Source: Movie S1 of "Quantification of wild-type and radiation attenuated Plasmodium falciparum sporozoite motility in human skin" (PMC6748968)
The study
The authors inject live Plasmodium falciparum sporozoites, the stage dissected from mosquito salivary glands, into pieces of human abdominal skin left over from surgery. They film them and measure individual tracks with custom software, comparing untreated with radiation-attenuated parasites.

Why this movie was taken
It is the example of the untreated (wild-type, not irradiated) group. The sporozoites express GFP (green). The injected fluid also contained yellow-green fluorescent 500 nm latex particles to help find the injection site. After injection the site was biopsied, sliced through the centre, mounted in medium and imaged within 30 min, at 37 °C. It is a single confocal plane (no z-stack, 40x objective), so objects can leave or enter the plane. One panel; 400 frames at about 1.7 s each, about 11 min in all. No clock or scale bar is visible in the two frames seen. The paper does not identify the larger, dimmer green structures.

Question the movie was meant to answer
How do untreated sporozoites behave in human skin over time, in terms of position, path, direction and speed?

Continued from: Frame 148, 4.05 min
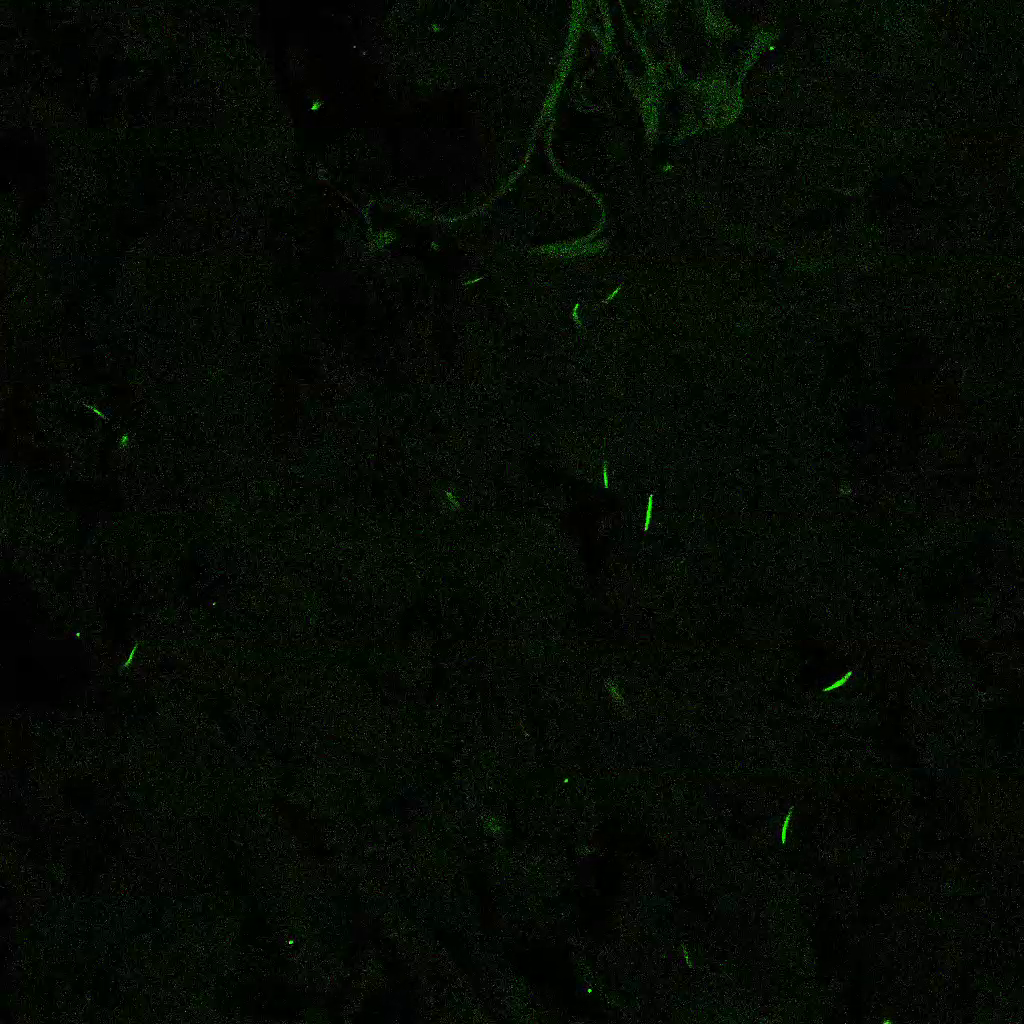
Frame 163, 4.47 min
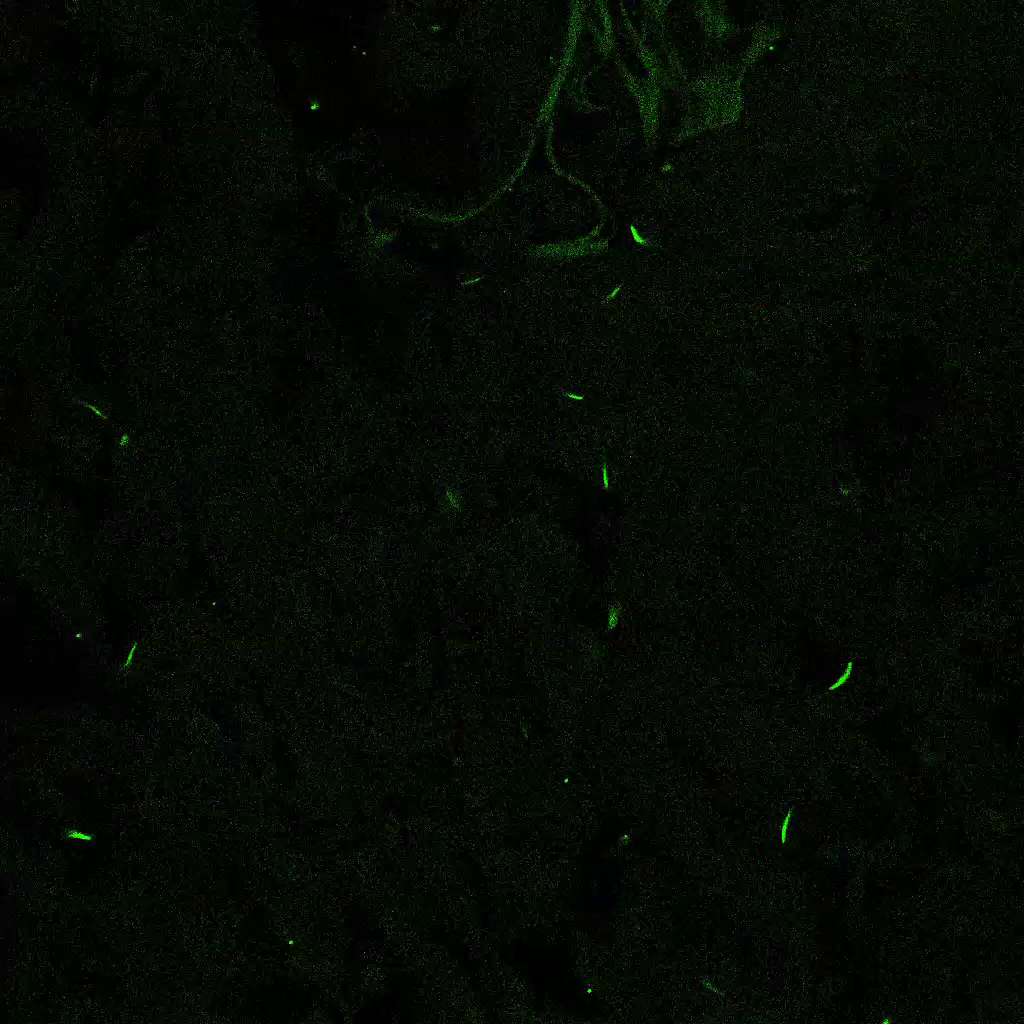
The sporozoite beside the central dark gap now keeps gliding instead of stalling again. It follows the margin for about three body lengths in 17 s, near 2 µm/s, then dims, shortens and almost stops at the gap's far end. It has probably tilted out of the plane, so some of the apparent slowing may be movement along the optical axis.

The parasite that had kinked free below the strand fades within 5 s. A dim smear then lies along its heading, and about 13 s after it faded a rod sharpens just beyond and moves off sideways, two to three body lengths from the start. It is probably the same cell, which kept gliding out of focus. Its former neighbour remains still.

The fast cell from the field's edge travels on as a smear near 2.4 µm/s (assuming an 11 µm body), reaches the strand's right end, sharpens there and bends. It has probably crossed about a third of the field mostly out of focus. Another parasite surfaces at the strand's left end and vanishes within about 10 s.

Lower in the field, a faint parasite holds, then turns and covers about one body length in 8 s. The cell at the right-hand gap only flexes and creeps, perhaps still held by matrix.

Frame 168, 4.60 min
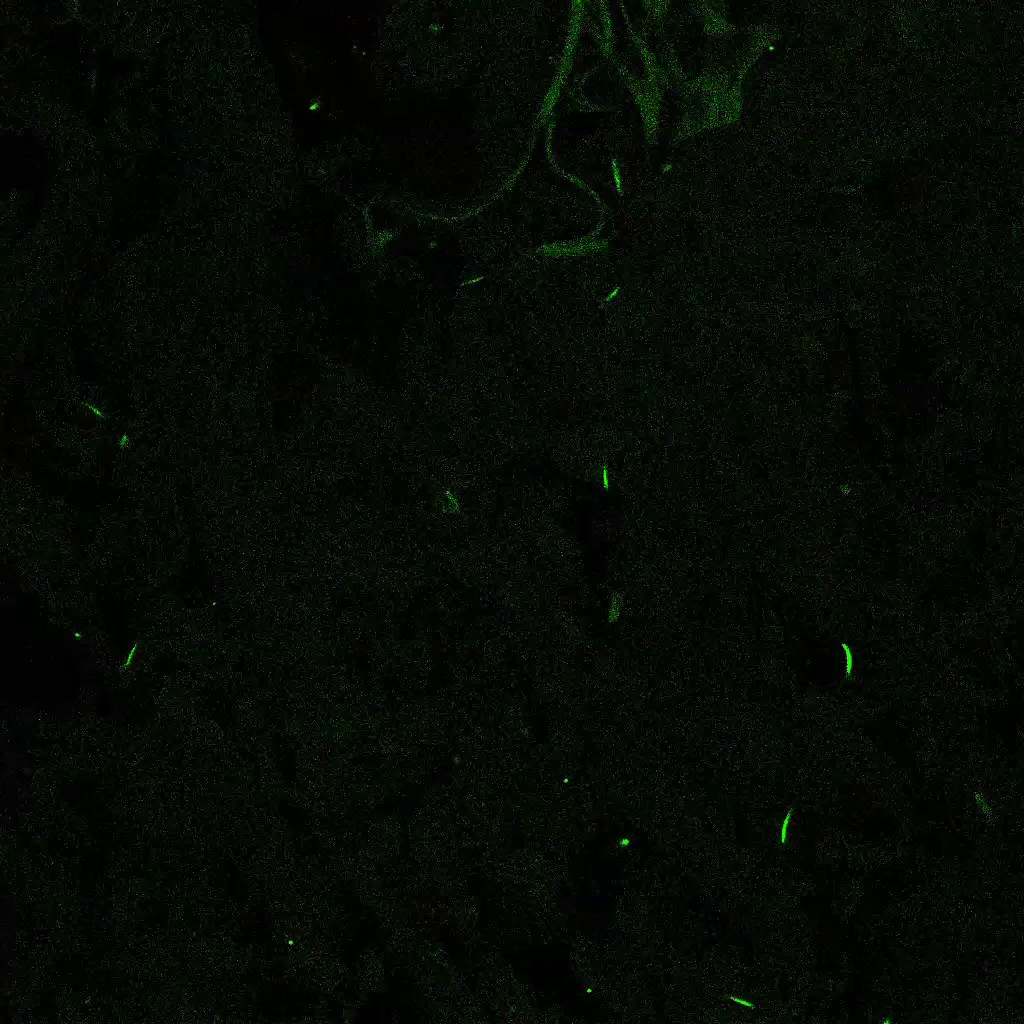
Several sporozoites resume or sustain gliding over these 8 s, while two leave the plane. The hooked parasite at the strand's right end, probably the fast cell from the field's edge, straightens and runs alongside the strand's loop, covering nearly two body lengths at about 2 µm/s (assuming an 11 µm body) and dimming at the end. Its body extends as it leaves the bend, so it has probably cleared an obstacle, though tilting into the plane could also lengthen it.

The right-hand gap cell, which had only flexed and crept, now advances about half a body length, its rear swinging round as it curves along the margin. This again fits guidance by the gap together with its natural curvature.

The rod that had moved off sideways below the strand and a bright parasite at the lower left both fade within about 4 s, probably diving. Near the bottom of the field, a faint cell brightens while gliding nearly one body length, and a compact body brightens in place, probably a steeply tilted parasite. Several others remain still.

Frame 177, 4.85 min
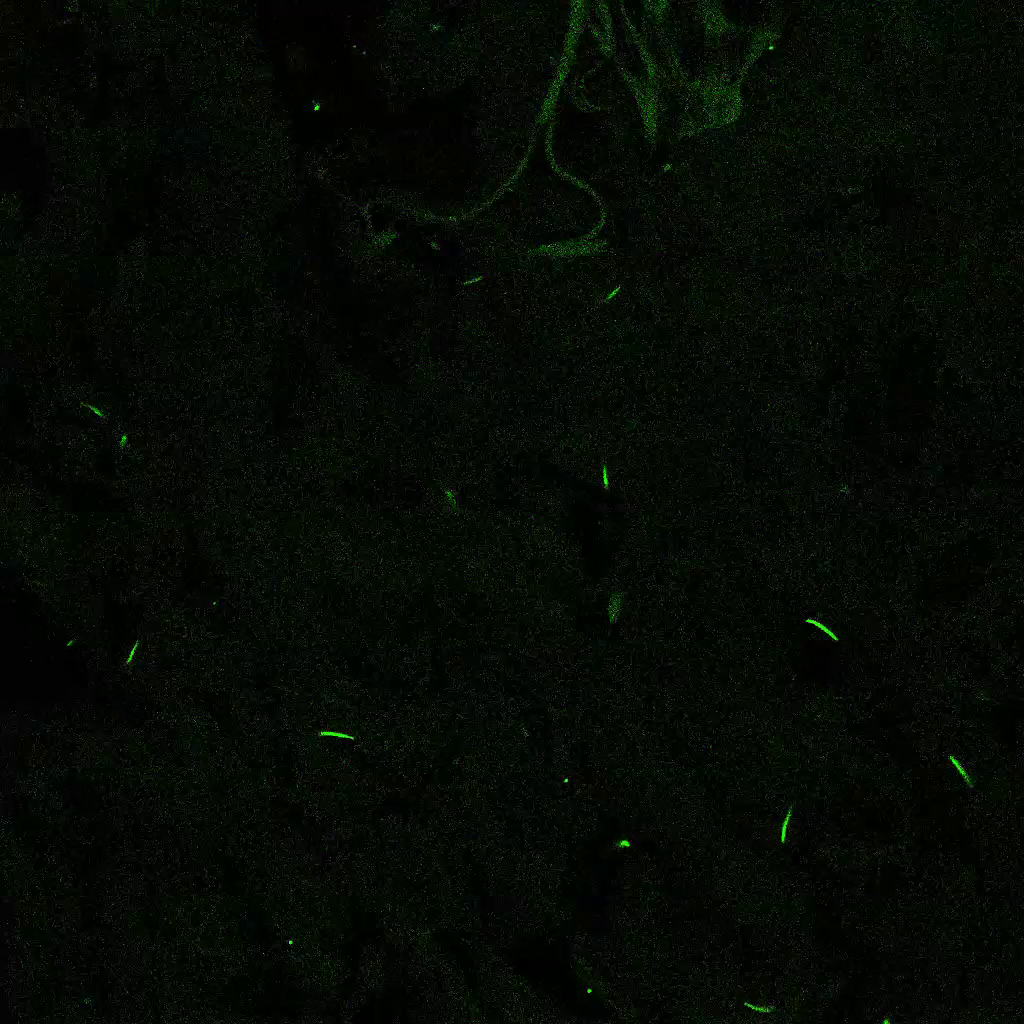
Gliding here ranges from steady travel to near-arrest. At the right-hand gap, the curved sporozoite rounds the upper margin, its front advancing just over one body length in 15 s and its rear following the bend. It moves near 1 µm/s, then at about half that (assuming an 11 µm body). The slowdown accompanies sharper bending at the front, so the margin may be resisting as well as guiding it.

Toward the right edge of the field, a faint parasite glides about one body length, brightening as it levels into the plane. Another emerges left of centre: its front advances about one body length in 7 s while its rear end hardly shifts, as expected of a cell surfacing obliquely. The parasite beside the strand's loop vanishes within 5 s, probably diving, while one at the bottom bends and creeps.

In the dark space at the far left, a bright point that had not moved for 4.7 min vanishes, and within about 3 s a short rod lies beside it. It was probably a sporozoite held end-on that tipped over, rather than a latex particle, though a second cell arriving is possible.

The dim cell at the central gap's far end stays put without fading away. That favours a real pause over my suggestion that movement along the optical axis explained its slowing. Several others also remain still.

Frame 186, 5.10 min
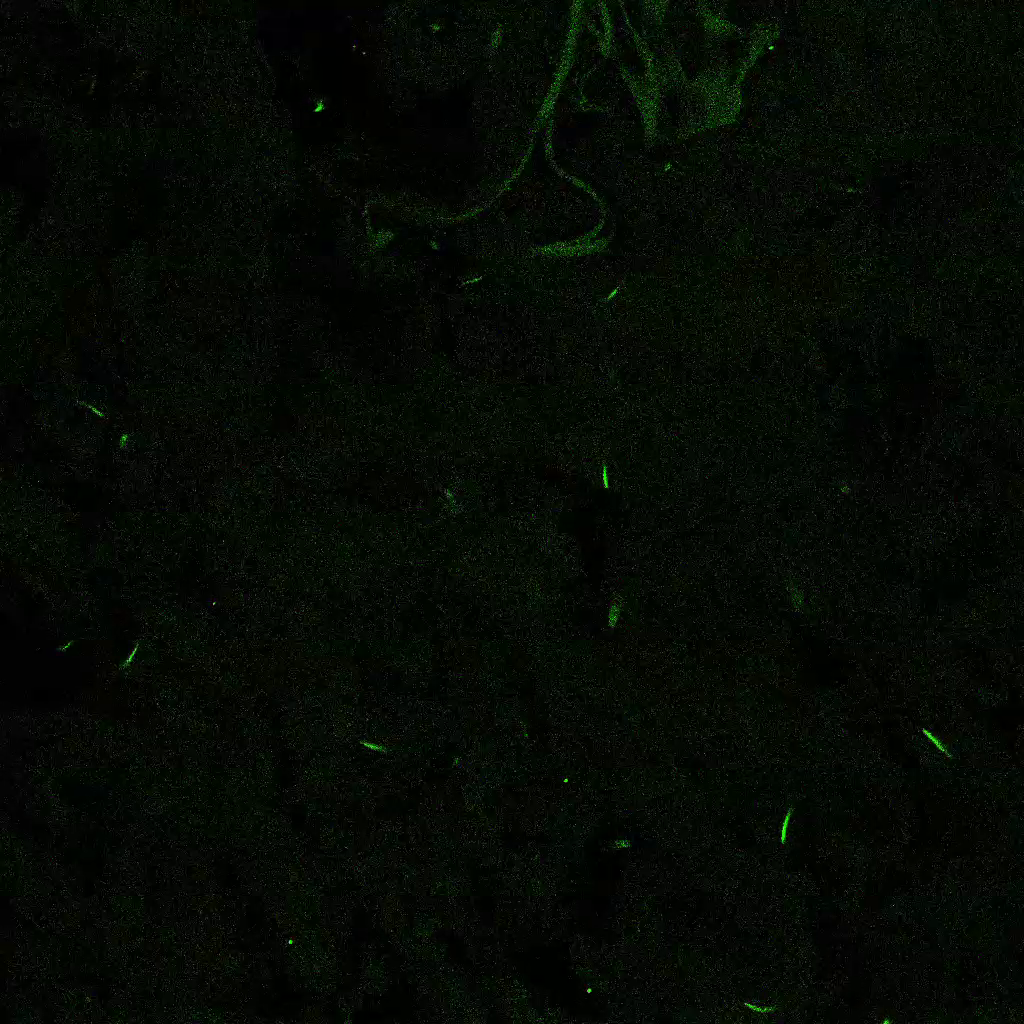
The curved sporozoite at the right-hand gap stops following the margin: its bend relaxes, its front turns away from the gap, and it dims from the front backward while its rear is still sharp. It is probably diving head first with its body following the same path. Since it leaves without completing the circuit, I probably overstated how firmly the margin steers it.

Gliding speed keeps switching within single cells. The right-edge parasite creeps near 0.3 µm/s for 10 s, then covers over half a body length in 5 s, near 1.6 µm/s (assuming an 11 µm body). The parasite left of centre does the reverse, advancing near 0.8 µm/s before stalling and dimming. Pulsed traction or uneven matrix could explain either.

In the dark space at the far left, the short rod that replaced the long-fixed point lengthens to over half a body, then holds. This supports a tilted sporozoite levelling into the plane.

A parasite surfaces in the dark space beside the strand and fades within about 7 s; a faint smear farther along is probably the same cell, which would be gliding near 2 µm/s. Several others remain still.

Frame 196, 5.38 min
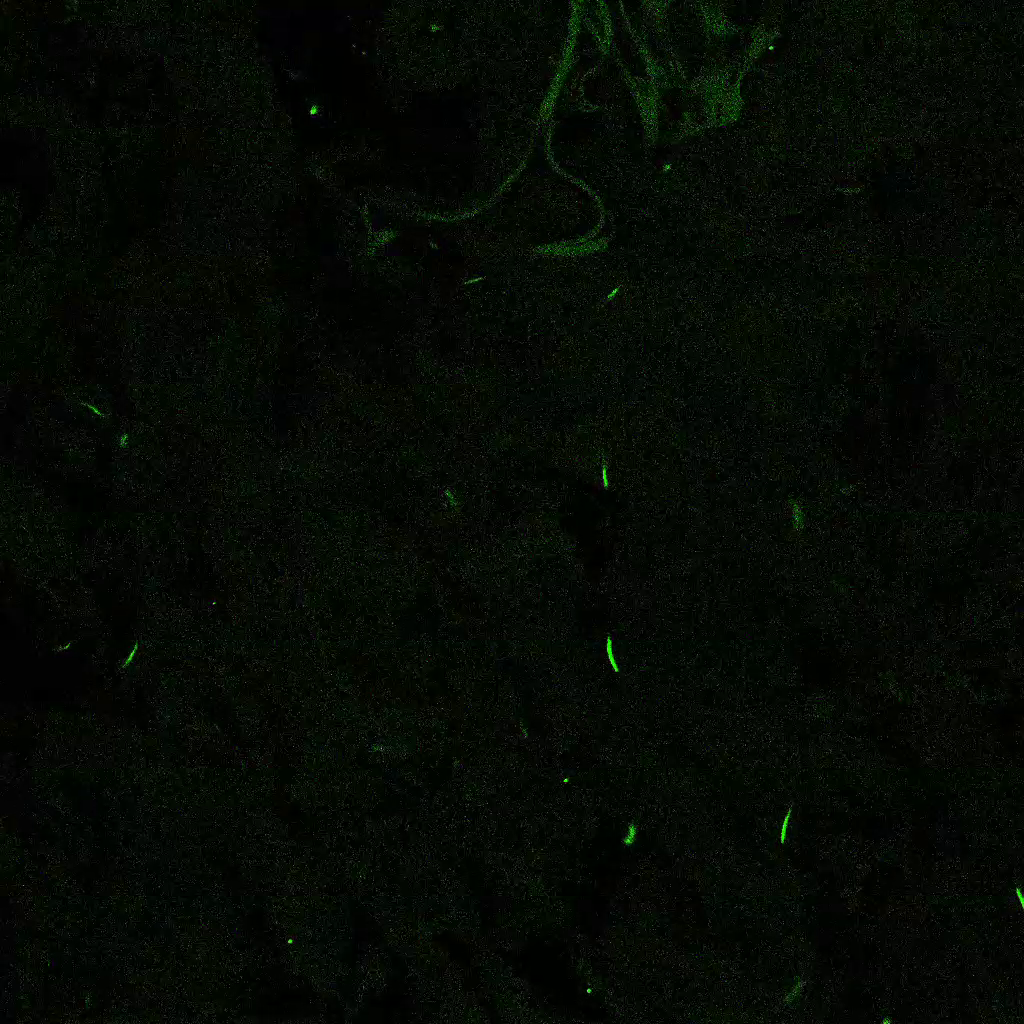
Paused sporozoites here can return to full speed, and the clearest case is the dim cell at the central gap's far end. After nearly stalling for most of a minute it creeps near 0.35 µm/s, brightening and lengthening as it levels into the plane, then advances about one body length in 5 s, near 2 µm/s. This supports a real pause; whether traction returned or an obstacle gave way is unseen.

The right-edge parasite does the reverse: it surges near 3 µm/s for about 3 s, then its front stalls while its rear keeps advancing, and it vanishes, probably diving along its own path.

A faint parasite beside the right-hand gap glides over two body lengths away in 17 s, a sustained 1.6 µm/s. It is probably the cell I described as diving, now levelled off just outside the plane rather than descending steeply.

The smear by the strand sharpens into a rod and leaves the field, confirming a gliding cell. A parasite at the bottom turns sharply and dims. Several others remain still.

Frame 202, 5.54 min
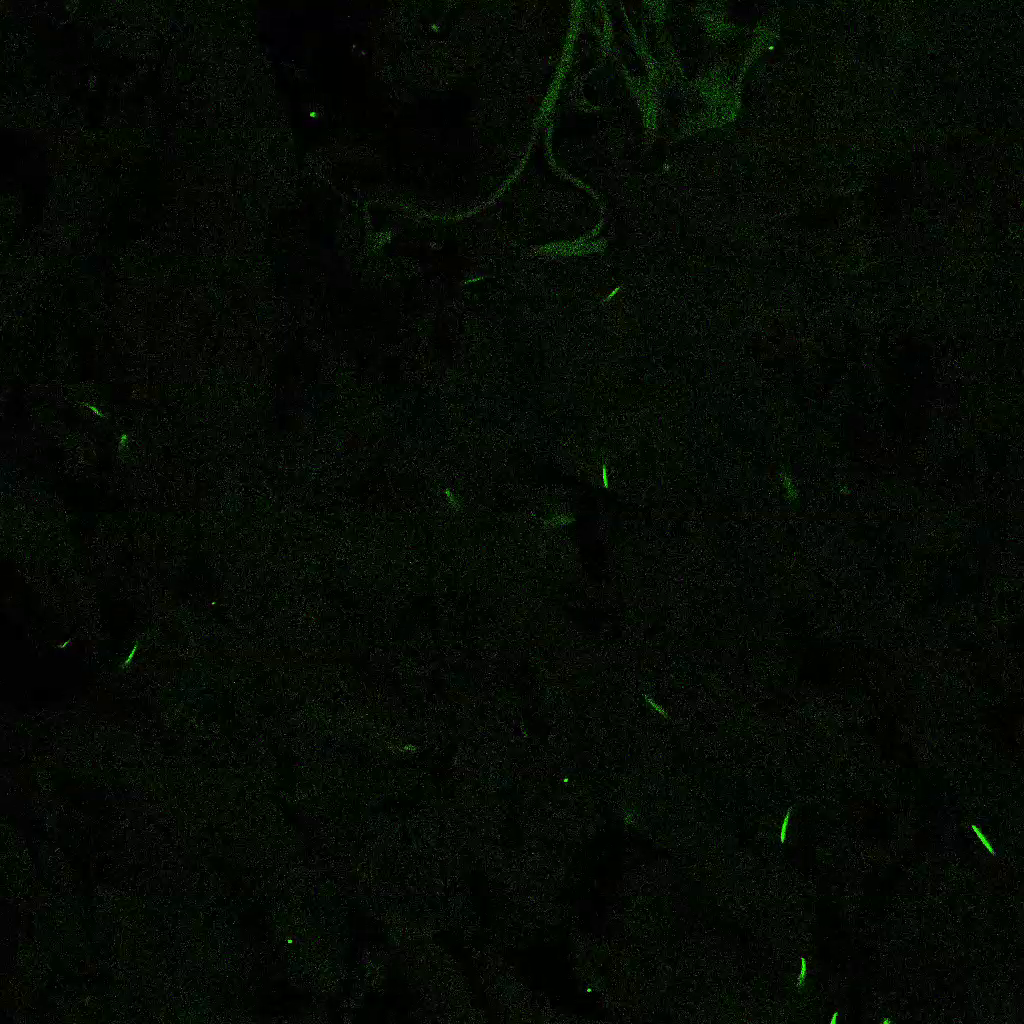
Resumed gliding is not a brief lurch: the sporozoite that stalled at the central gap's far end swings about 40° into a new heading and leaves the gap. Its front covers nearly two body lengths in 10 s, starting near 3 µm/s and falling to roughly 1.5 µm/s (assuming an 11 µm body). Because it straightens and dims as it slows, a change of depth may account for some of the lost in-plane speed.

A parasite entering at the right edge of the field shows the opposite pattern, holding about 2.3 µm/s along a nearly straight path and staying sharp. It probably has steady adhesion and little obstruction. The faint one beyond the right-hand gap also keeps moving, but slows to about 1 µm/s.

Lower in the field, a bright parasite shrinks and fades almost in place, as expected of a steep dive. The one that had turned and dimmed near the bottom brightens and advances half a body length, probably returning to the plane. Several others remain still.

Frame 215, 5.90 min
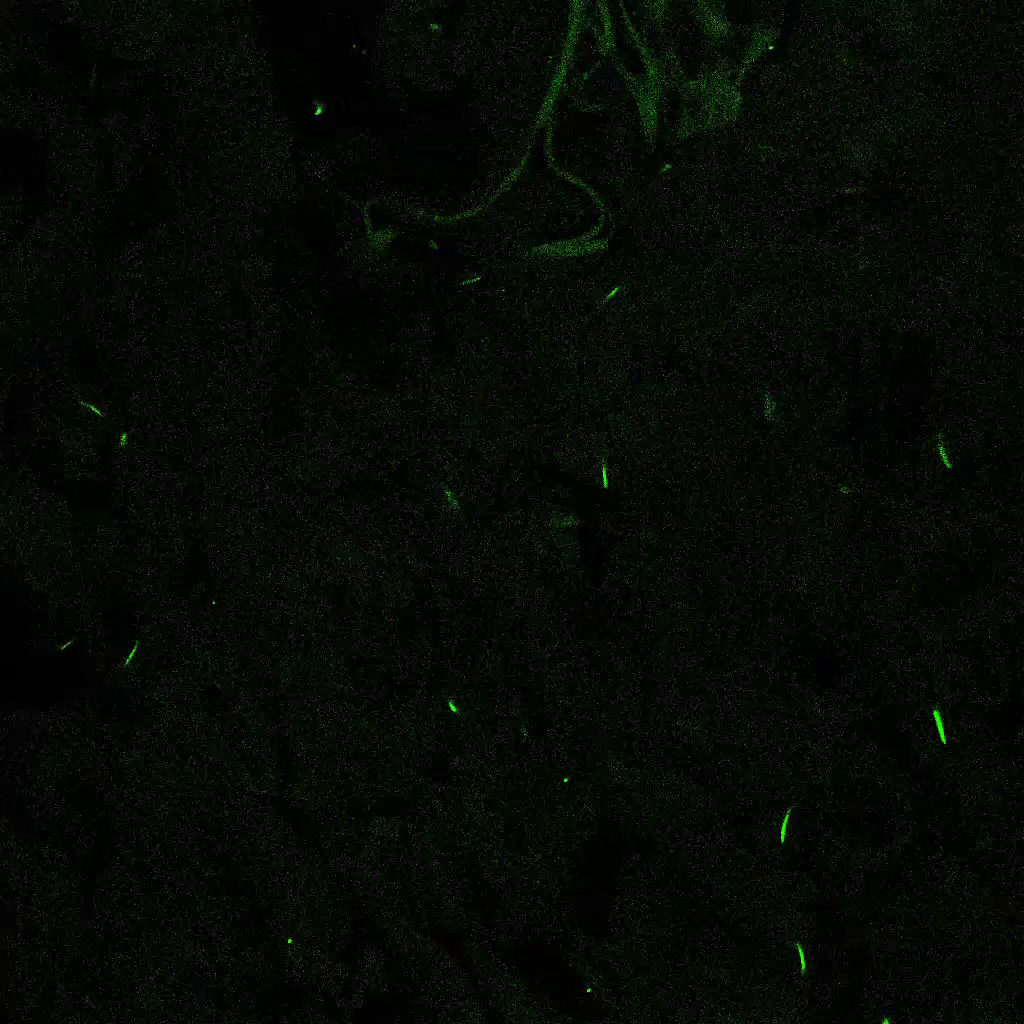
Even the steadiest gliding sporozoite changes pace and heading. The one that entered at the right edge of the field travels about 3.5 body lengths in 22 s and stays sharp. Its speed falls from roughly 1.9 to 1.2 µm/s (assuming an 11 µm body), then climbs to about 2.5 µm/s as its path bends about 15–20°. My inference of steady adhesion and little obstruction was therefore premature. Because it stays in focus, changing depth is a less likely cause than uneven traction or matrix resistance.

The faint parasite beyond the right-hand gap slows from about 1.5 to 0.7 µm/s. The one that left the central gap creeps on and fades out within about 11 s, supporting a change of depth. One near the bottom advances about half a body length as its axis swings.

In the last few seconds, one parasite surfaces toward the right edge and a compact, probably tilted one appears left of centre. In the dark space beside the strand, a bright point shifts slightly and elongates, so it is probably a tilting sporozoite rather than a latex particle. Several others remain still.

